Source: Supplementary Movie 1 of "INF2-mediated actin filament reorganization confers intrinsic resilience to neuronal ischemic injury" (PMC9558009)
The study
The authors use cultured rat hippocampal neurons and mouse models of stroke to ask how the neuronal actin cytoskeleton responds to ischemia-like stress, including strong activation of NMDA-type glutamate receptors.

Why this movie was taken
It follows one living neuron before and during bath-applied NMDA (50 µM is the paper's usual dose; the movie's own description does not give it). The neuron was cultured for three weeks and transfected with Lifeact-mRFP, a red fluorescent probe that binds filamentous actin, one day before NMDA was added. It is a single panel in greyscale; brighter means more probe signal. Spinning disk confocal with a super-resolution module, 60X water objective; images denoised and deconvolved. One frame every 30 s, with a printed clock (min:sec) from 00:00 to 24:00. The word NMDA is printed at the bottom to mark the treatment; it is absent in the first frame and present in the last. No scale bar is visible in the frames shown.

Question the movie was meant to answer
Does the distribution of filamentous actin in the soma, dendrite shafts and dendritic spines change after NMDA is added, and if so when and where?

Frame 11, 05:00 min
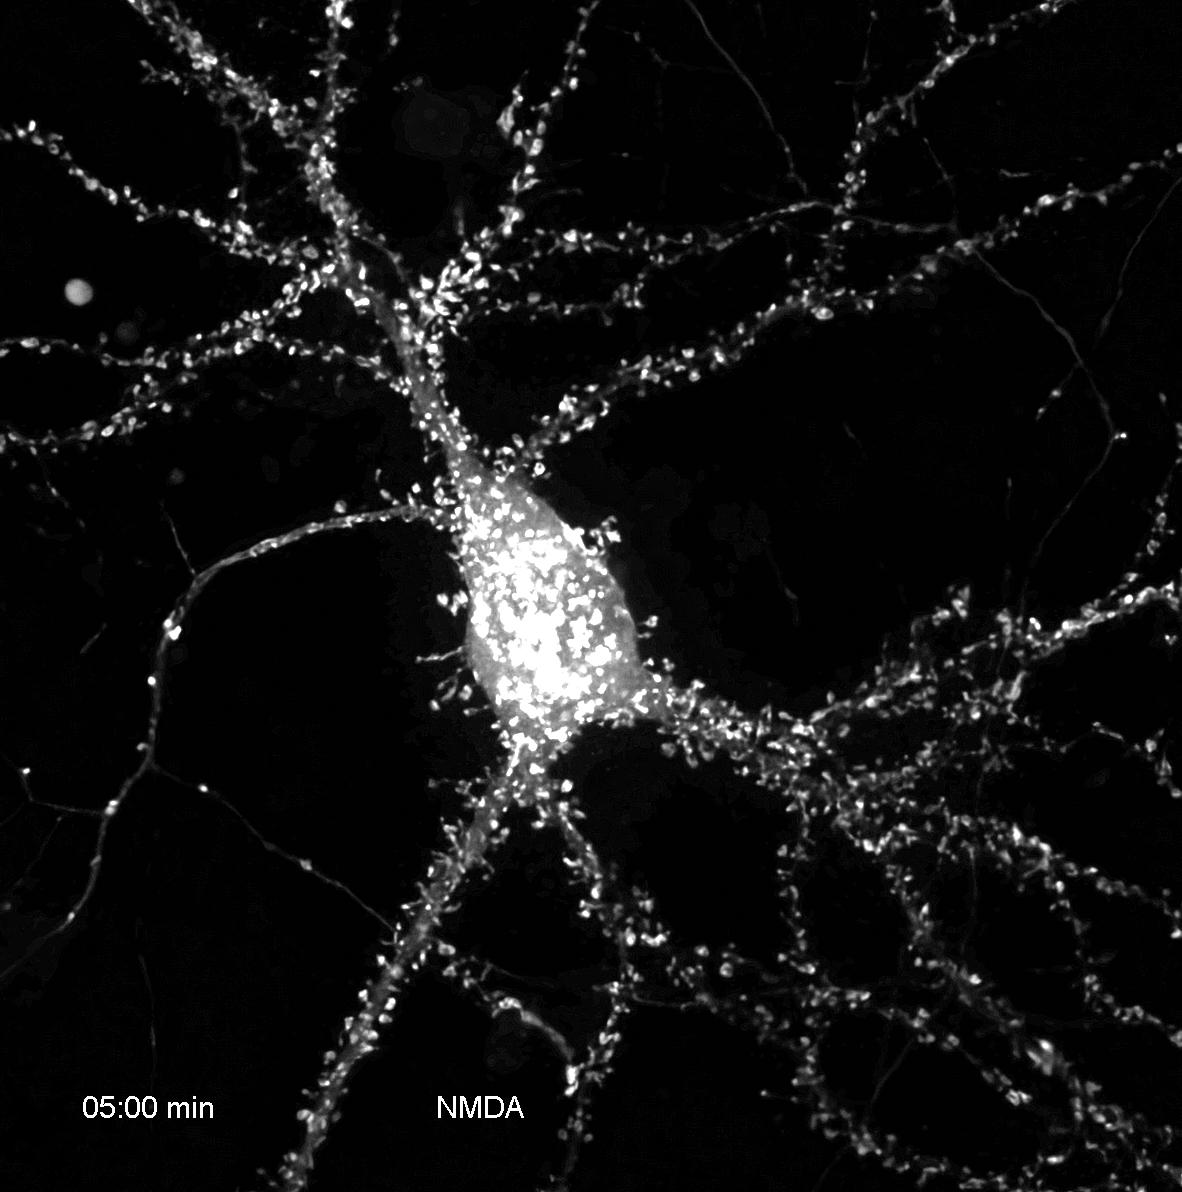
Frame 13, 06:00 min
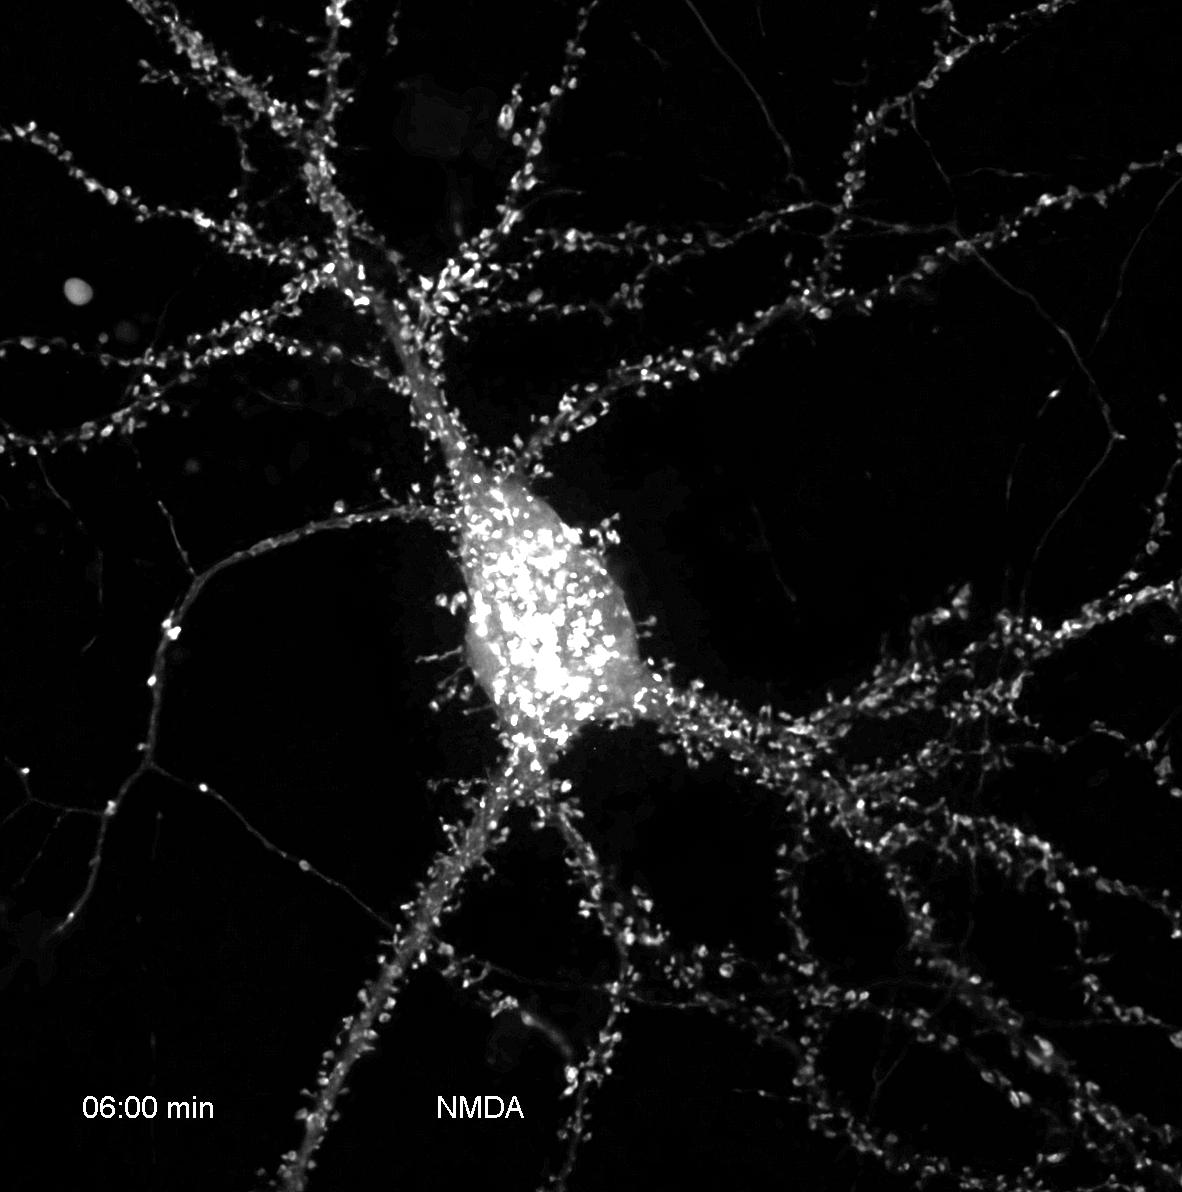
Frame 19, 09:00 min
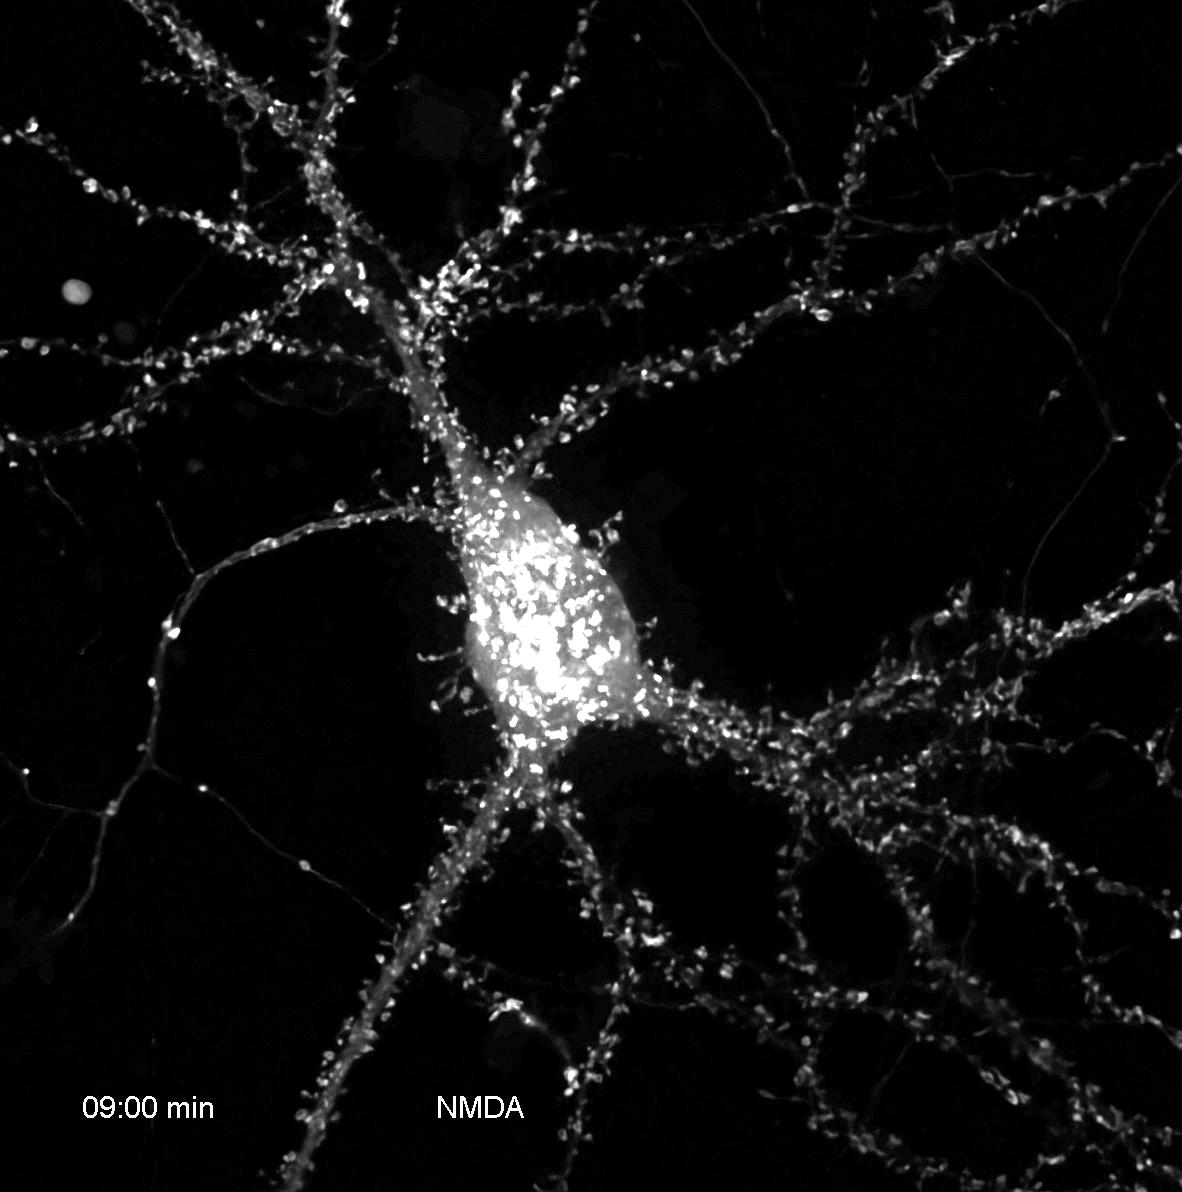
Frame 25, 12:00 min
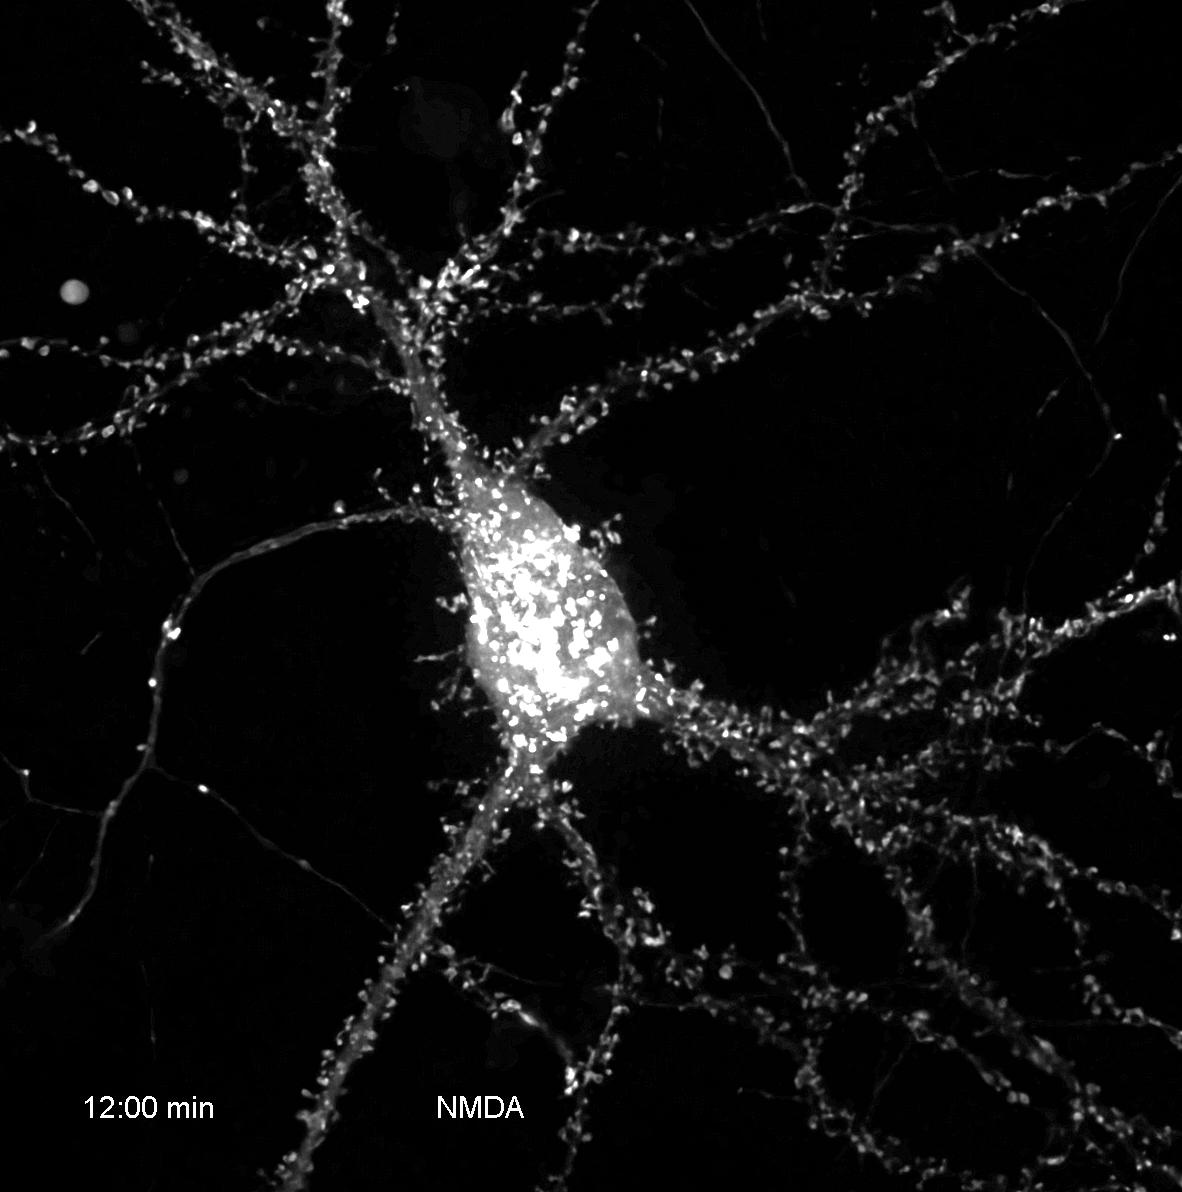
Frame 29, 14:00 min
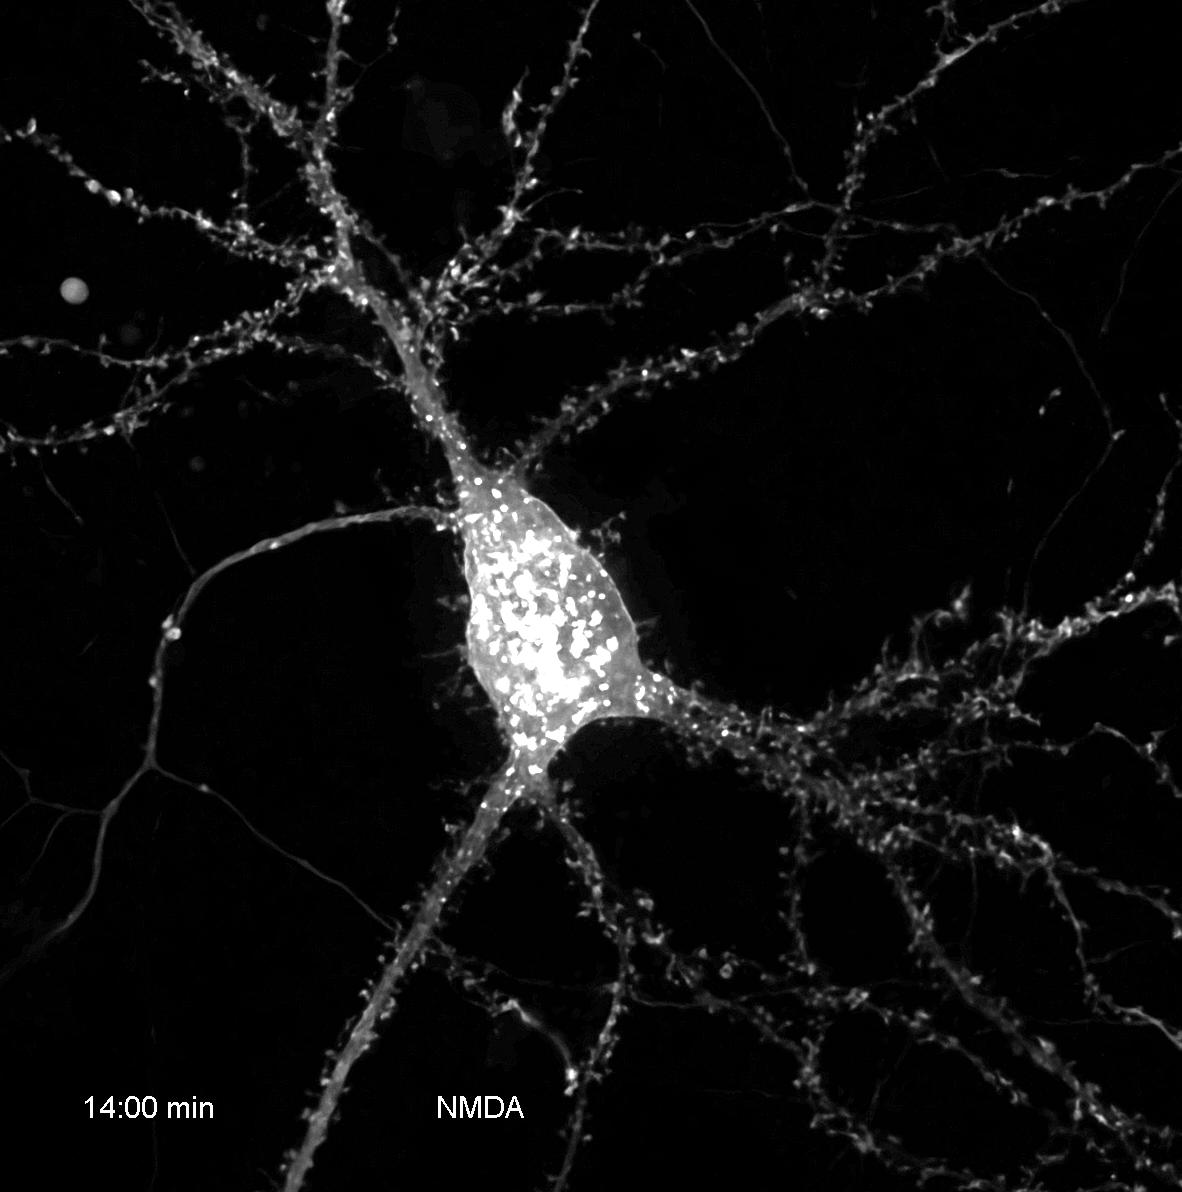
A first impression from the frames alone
Spines hold their actin for about eight minutes under NMDA, then empty within about two minutes. Seen: spine heads stay bright from the NMDA label (5:00) through 12:00. They fade from about 13:00-13:30 and are mostly empty by 15:00, on branches pointing in every direction. A known fast spine pool turns over in about a minute, so a graded block of assembly should show earlier. Inference: the cell crosses a shared threshold, such as failing calcium clearance, mitochondrial depolarisation or falling ATP. Slow drug mixing is the plain alternative.

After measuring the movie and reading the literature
Spines keep actin for minutes, then empty together
In the one neuron filmed, spines kept most of their actin for several minutes after NMDA and then most lost it within a few minutes of each other; the paper already describes and plots this, and its own figures disagree about how long this cell waited.

What cannot be tested comes first: this is one neuron, with no vehicle, receptor-blocker or dye-timed control movie, so neither the cause of the delay nor its dependence on NMDA can be settled here.

Within that limit the observation holds. Mean brightness of 523 tracked spine heads is 155 at 6:00, 134 at 12:00, 81 at 15:30 and 68 at the end. The population midpoint is 14.4 min; single spines take a median 2.5 min to fall from 80 to 20%, the population 3.9 min from 10 to 90%. 'About two minutes' describes the steep core. Of 390 spines with a clear drop, 284 reach half within 13-15 min, 33 later than 16 and 4 before 12. The picture is not perfectly clean: a fifth of the loss comes before 12:00, and 101 of 523 peaks lose little. Shaft signal rises in the same minutes, with no resolvable order; that opposite movement rules out focus or bleaching as the cause.

In movie 2, four of four somata gain actin 7-8 min after the label; its spines cannot be scored.

The paper already says this: delays of 3-20 min, then a rapid change over 4-6 min, with spine loss overlapping shaft gain. Fig. 2c plots it, very probably from this recording: the whole-field shaft trace matches at zero lag only (r 0.98; 0.64 before the drop). The spine trace alone would not prove it.

A labelling conflict remains. Fig. 2c draws NMDA at about 9.4 min; the movie prints it at 5:00. Fig. 2d, the same apical dendrite at -1.5, 5, 9 and 19 min, matches frames 8, 21, 29 and 49, which requires 5:00. The largest frame-to-frame disturbance before the switch is also at 4:30-5:00. I favour 5:00, but the delay is about eight or about three and a half minutes depending on the figure read.

The threshold idea is plausible but undecided. Stochastic delayed calcium collapse is known in glutamate-treated neurons, yet calcium, ATP and mitochondria were not imaged. Against slow mixing, the paper shows actinified and spiny neurons side by side, more INF2 in those that switch early, and more switching when INF2 is added. For it, I found no sign that the cell sensed NMDA before the switch, and a drug front would also reach all branches together.

What remains beyond the paper is small: per-spine synchrony in one cell, and the conflict over when NMDA was added. The decisive test is calcium plus Lifeact with a co-applied tracer, in many cells.

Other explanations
1. Slow mixing or late drug arrival as the main cause of the delay (about 20%). For: Methods say NMDA was added directly to conditioned medium in the culture assays; I found no perfusion or tracer described for the movies; branches switching together, and 4 of 4 somata in movie 2 within about a minute, also suit a shared drug front; no early response was found before the switch. Against: 3-20 min delays between neurons; an actinified and a spiny neuron side by side in one field, and INF2 level shifting the response; fixed cultures 0% at 2 min, about 37% at 5, 55% at 15, 80% at 30. None of this tests mixing in this dish.
2. Misplaced label, true delay about 3.5 min (about 15%). For: Fig. 2c line. Against: Fig. 2d panels '-1.5, 5, 9, 19 min' match frames 8, 21, 29, 49 by eye, and '19 min' cannot exist in a 24 min record if NMDA came at 9.4. The three lowest frame-to-frame correlations before the switch all surround 4:30-5:00 (0.951-0.965); pairs around 9:00 are 0.970-0.974, within the ordinary range.
3. Focus, bleaching or display scaling as the cause of the exchange (under 3%). Spine and shaft move in opposite directions; the sphere stays within several percent.
4. Swelling dilutes the probe (under 10%). Lower-dendrite width does not rise at 13-15 min, and dilution would not brighten the shaft. The lack of visible swelling also goes against the paper's swelling trigger in this cell, but it is only two dendrite profiles, measured from an actin probe.
5. Lifeact moving without F-actin loss (about 10%). Phalloidin and F-tractin in the paper show the same change.

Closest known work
Nearest: PMC9558009 (source, opened): same cell, same delay and switch, described and plotted. Left as new: only the per-spine half-times and map in one neuron, and the two conflicting NMDA times.
PMC9313431 (opened, passages): delayed calcium deregulation in glutamate-treated cortical neurons is stochastic in timing from cell to cell and coincides with abrupt mitochondrial depolarisation. Same: variable latency then a sudden cell event. Differs: calcium and mitochondria, glutamate, no actin.
PMC3899004 (opened, passages): GFP-drebrin A begins leaving spines immediately on chemical LTP stimulation. Differs: no delay, reversible, mild stimulus.
PMC7053173 (opened, passages): 3 min NMDA then rest gives rapid spine shrinkage via JNK. Differs: milder, shrinkage rather than emptying across the cell.
PMC3825632 (not opened, abstract): NMDA-induced, cofilin-dependent spine actin loss via SPIN90.
PMC5140269 (not opened, abstract): calcium triggers an INF2 actin reset within seconds in many cell types; same formin, much faster.

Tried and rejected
Sign that the cell sensed NMDA before the switch: spine movement and frame-to-frame correlation show no clear change from 6:00 to 12:00, then a clear disturbance at 13:00-14:30, so the measure works but finds no early response. Width of two dendrites: no swelling seen, weak test. Soma area by fixed threshold: follows brightness. One-sided wave: only weak correlations with x and y (0.11, -0.14). Shaft-before-spine order: not resolved. Individual early loss: swamped by ordinary fluctuation (86 of 523 below 80% even before the label). Identifying Fig. 2c from spine wiggles: not discriminating; the whole-field shaft trace is. Hand-picked shaft patch: replaced by the unselected one. Movie 2 puncta counts: overlap and brightness step. Movie 2 label by pixel maximum or correlation: fooled by bright puncta, read by eye.

